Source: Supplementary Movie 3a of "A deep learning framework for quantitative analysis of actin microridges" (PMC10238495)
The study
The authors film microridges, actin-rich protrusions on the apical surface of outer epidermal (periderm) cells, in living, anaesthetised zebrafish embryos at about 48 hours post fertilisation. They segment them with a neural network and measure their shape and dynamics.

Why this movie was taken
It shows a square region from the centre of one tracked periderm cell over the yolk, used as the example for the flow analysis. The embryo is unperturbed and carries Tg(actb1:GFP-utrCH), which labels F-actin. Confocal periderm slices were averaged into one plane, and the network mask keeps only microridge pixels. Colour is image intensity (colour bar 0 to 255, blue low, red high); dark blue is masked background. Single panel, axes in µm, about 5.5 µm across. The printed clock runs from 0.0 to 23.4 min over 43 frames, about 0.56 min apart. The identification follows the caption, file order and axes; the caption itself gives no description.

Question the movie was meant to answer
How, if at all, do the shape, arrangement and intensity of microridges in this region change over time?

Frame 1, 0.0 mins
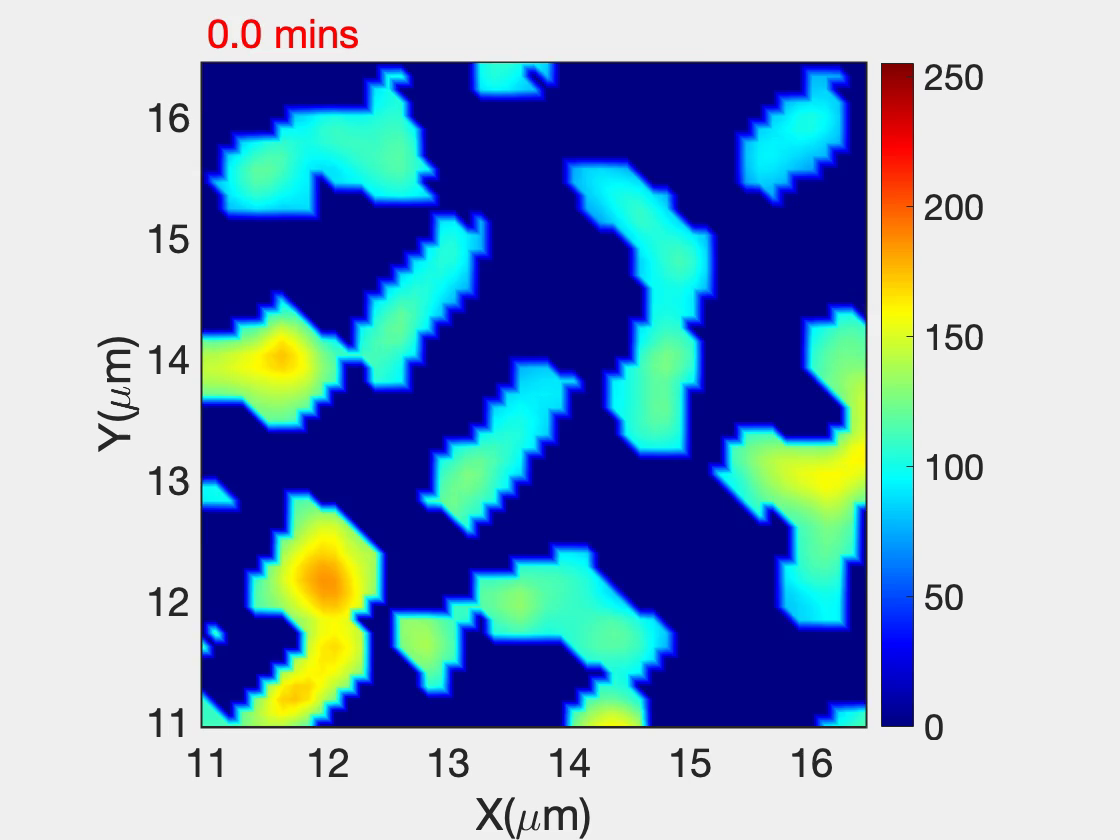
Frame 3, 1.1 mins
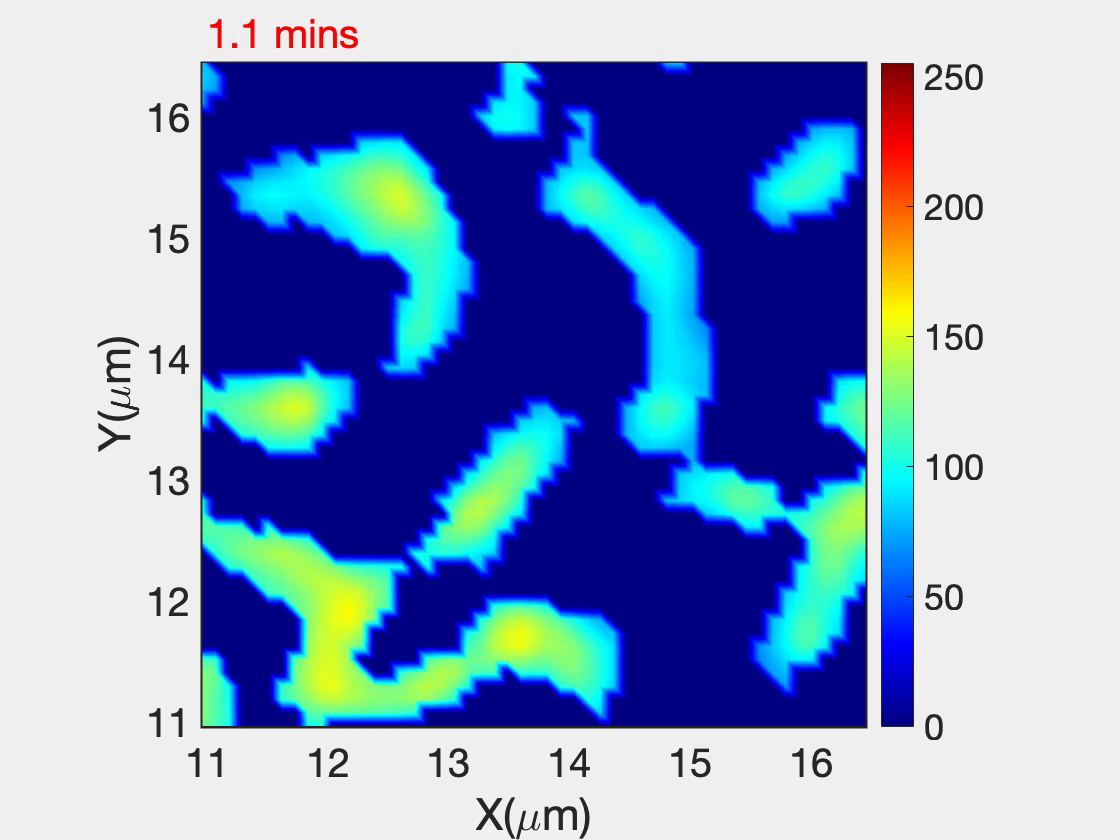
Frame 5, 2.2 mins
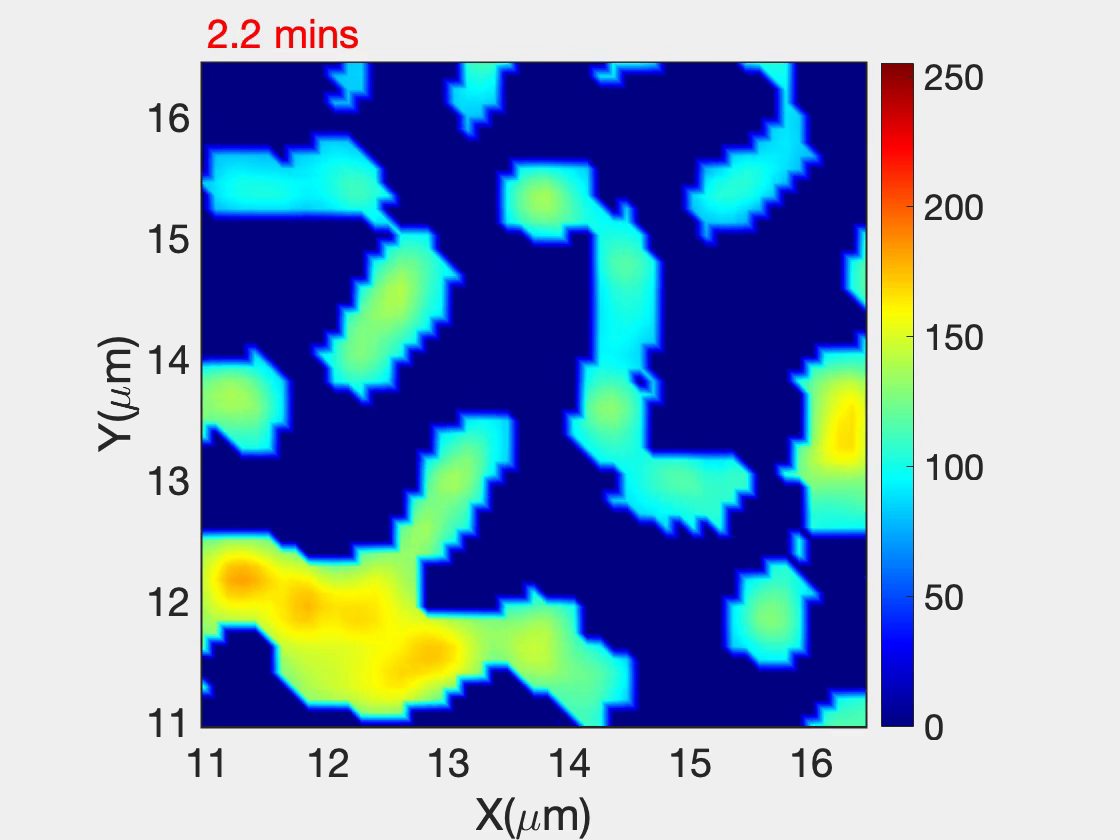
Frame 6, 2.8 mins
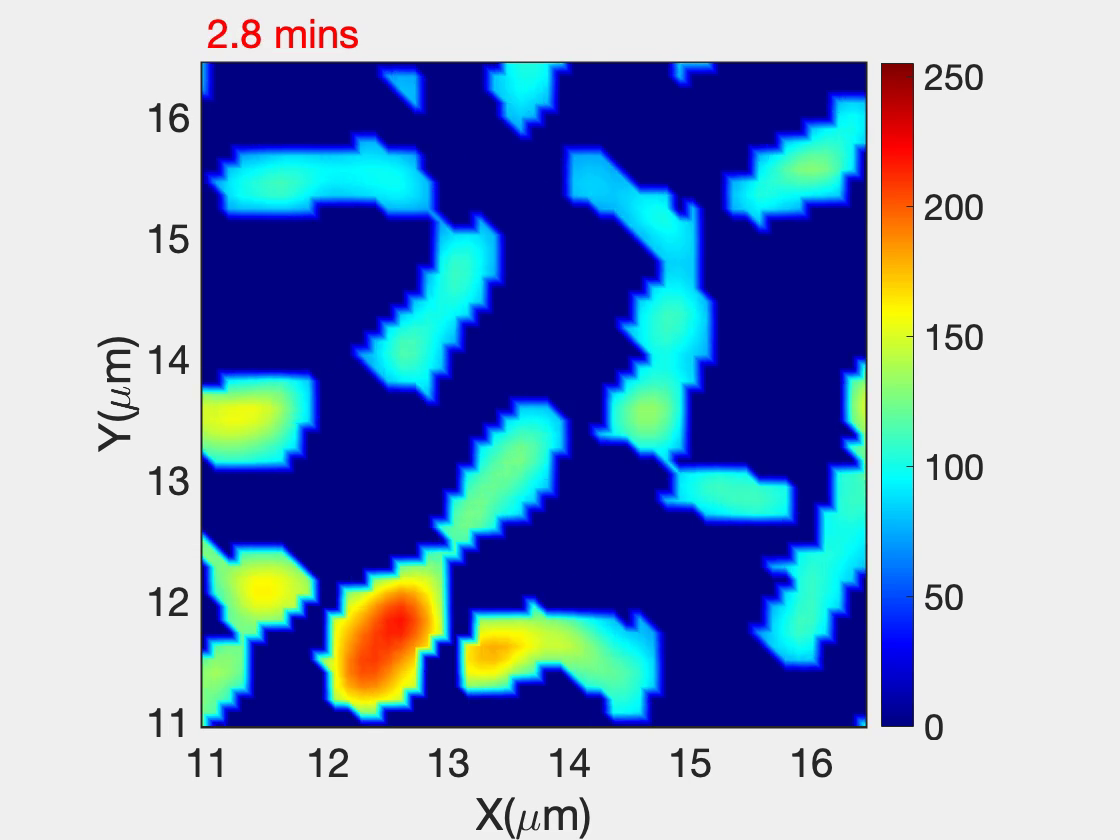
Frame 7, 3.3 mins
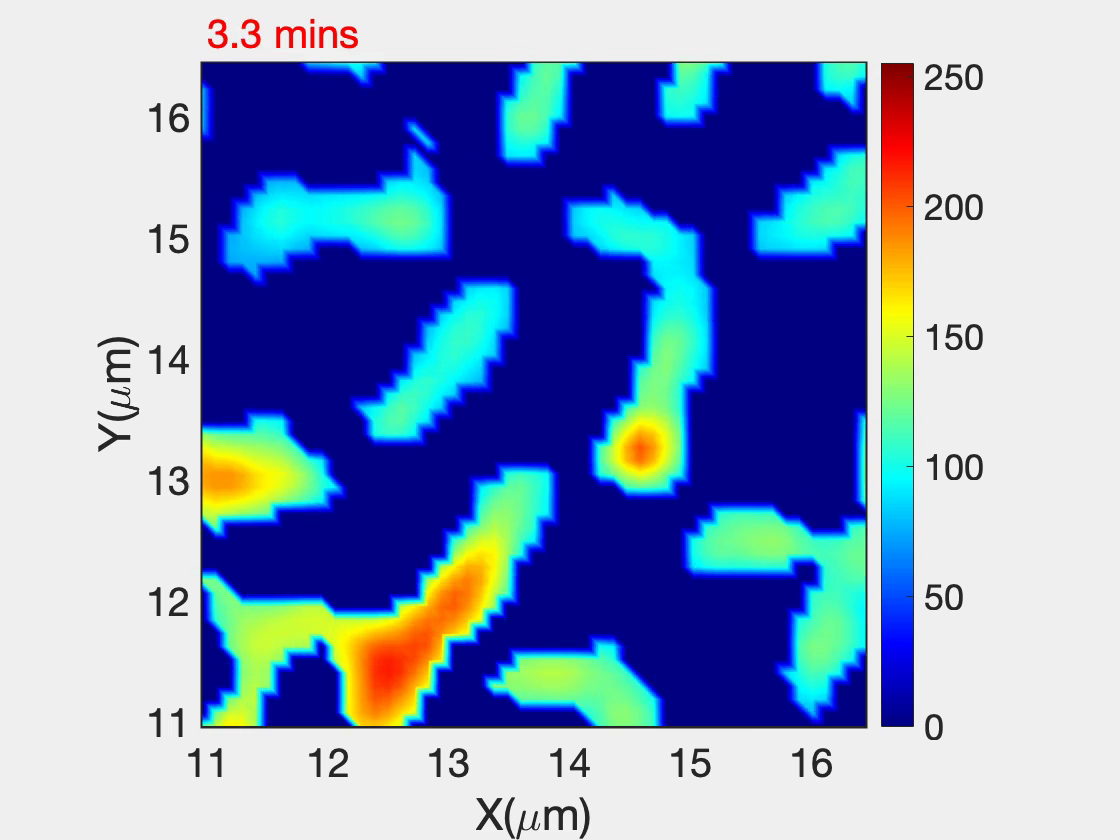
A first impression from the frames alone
The printed order fits one exact file-name sort, so the flow analysis may contain seven false steps. Seen: frames 11, 22 and 33 do not fit their neighbours, frames 38-43 do not follow frame 37, and frame 43 leads into frame 1. Inference: this is what text sorting gives for 43 numbered files when the number is followed by a character that sorts after digits, such as an underscore or letter. The order would be 10-19, 1, 20-29, 2, 30-39, 3, 40-43, 4-9. That puts files 1, 2 and 3 at positions 11, 22 and 33 and files 4-9 at positions 38-43. Sorting names of the form '1.tif' would put the breaks one position later, which does not fit. If the published flow used the same list, the steps 10-11, 11-12, 21-22, 22-23, 32-33, 33-34 and 37-38 would give false speeds, and any time trend would be scrambled.

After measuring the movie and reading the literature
Microridge movies play frames in file-name order
In both whole-cell movies tested, the frames of zebrafish skin cells run in the alphabetical order of numbered files rather than in time order, and for one cell the published flow movie appears to have been calculated from that shuffled sequence.

What could not be tested comes first: raw time stamps, the authors' code, order in Movies 4a and 5 (opened, not measured) and in 4b and 6 (not opened). The frame order below is measured; its cause is inferred.

Ridges on this skin cell rearrange gradually, yet the published movie jumps at seven moments. Did the cell jump, or is the film out of order?

The small square of Movie 3a is suggestive but noisy, and two predicted joins look bad in it. Movie 1 shows the whole of the same cell at the same 43 clock times. After registration, 35 consecutive pairs correlate at 0.73-0.83, and 7 of 7 named joins fall to 0.27-0.35, with no overlap. A search for the smoothest ordering, given no hint, returned the predicted text sort in 43 of 43 positions: 10-19, 1, 20-29, 2, 30-39, 3, 40-43, 4-9. Re-sorted, similarity decays smoothly with time. A sort with a dot after the number fails.

The flank cell of Movie 2, with 21 frames, is an independent test. The same rule predicts different breaks; 3 of 3 drop (0.37-0.44 against 0.67-0.82) and 3 of 3 predicted joins are normal. The unprompted path there differs by one near-tied swap of frames 2 and 3. So 2 of 2 whole cells follow the rule. Labels in the text layer of Supplementary Fig. 3 fit names such as cell17t42_011019; the underscore is an inference.

Did the shuffled list reach the analysis? The paper says these tracked cells were the input to its optical flow, and Movie 3b labels steps across false joins. At 9 of 9 testable affected frames, its divergence maps match printed neighbours better than true ones (median r 0.21 vs 0.10), but these correlations are low and two margins are tiny. I infer that this cell's flow used the shuffled order.

The effect is not the expected set of speed peaks. Steps into stray frames are only 1.1-1.4 times the median, while 2 of 3 steps at stray frames are low (0.41 and 0.60 of the median) and the third is ordinary (0.91). A centred three-frame flow would do this, because it compares files one interval apart; that mechanism is not tested on their code. Equally low values occur at correctly ordered steps, so real or other fluctuation remains. In Supplementary Fig. 4, deep minima near 11.7, 17.8 and 23.9 min fall at positions 22, 33 and 44, but none stands out at position 11 and there are other lows, so this is only a lead. Means change by a few per cent in my approximation. The step shown in Fig. 5 joins true neighbours. No correction or earlier report was found.

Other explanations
1. Real sudden reorganisation. Against: the odd frames fit one another and the frames around them join normally. <0.005.
2. Drift, focus, crop jitter or a segmentation change. Against: 7 of 7 drops persist after registration of the unsegmented whole cell, and similarity returns in the predicted pairs. <0.005.
3. Text sort with a dot after the number. Against: mean 0.660, minimum 0.25 in Movie 1; failing joins 0.41-0.55 in Movie 2. Rejected.
4. Only the display movies were mis-sorted and the flow used true order. Against: 9 of 9 map comparisons and the step labels. For: low map correlations. About 0.1.
5. A slightly different permutation. Movie 1 gives the prediction exactly; Movie 2 leaves one near-tie.

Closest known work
PMC10238495 (source; the only paper opened): same movies, printed order treated as true time. New here: the frame permutation in 2 cells and its likely entry into one cell's flow.
PMC4309568, PMC6704121, PMC7535935, PMC4895443 (abstract openings seen in search only, not opened): microridge dynamics, structure and length control; none is indicated to concern frame order in this dataset.
Searches for a correction to the source and for file-sorting errors in time-lapse analysis found no match; this covers only openly licensed PubMed Central titles and abstracts. That text sorting misorders unpadded numbers is general knowledge; only its occurrence here is new. A recalled eLife 2021 myosin-minifilament microridge paper was not returned.

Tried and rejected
Crop-only correlation was too noisy, with two predicted joins near zero. The first Movie 2 matrix timed out and was redone at lower resolution. A two-frame flow did not reproduce Movie 3b (strain r = 0.18; map r 0.085), so the first reader's expected speed peaks appear in my two-frame flow but not clearly in the published one: steps into stray frames (10, 21, 32) are 1.37, 1.17 and 1.10 of the median (ranks 35, 28, 26 of 42) and step 37 is rank 11. Dips are not unique to stray frames: correctly ordered steps 5, 20, 35 and 40 are as low as or lower than frame 22. The highest strain of all is step 1, which joins true neighbours (possibly filter start-up, untested). No large bias of the means: in my approximate three-frame flow the printed order raised mean strain about 6%, speed about 2%, and strain SD from 0.40 to 0.46.

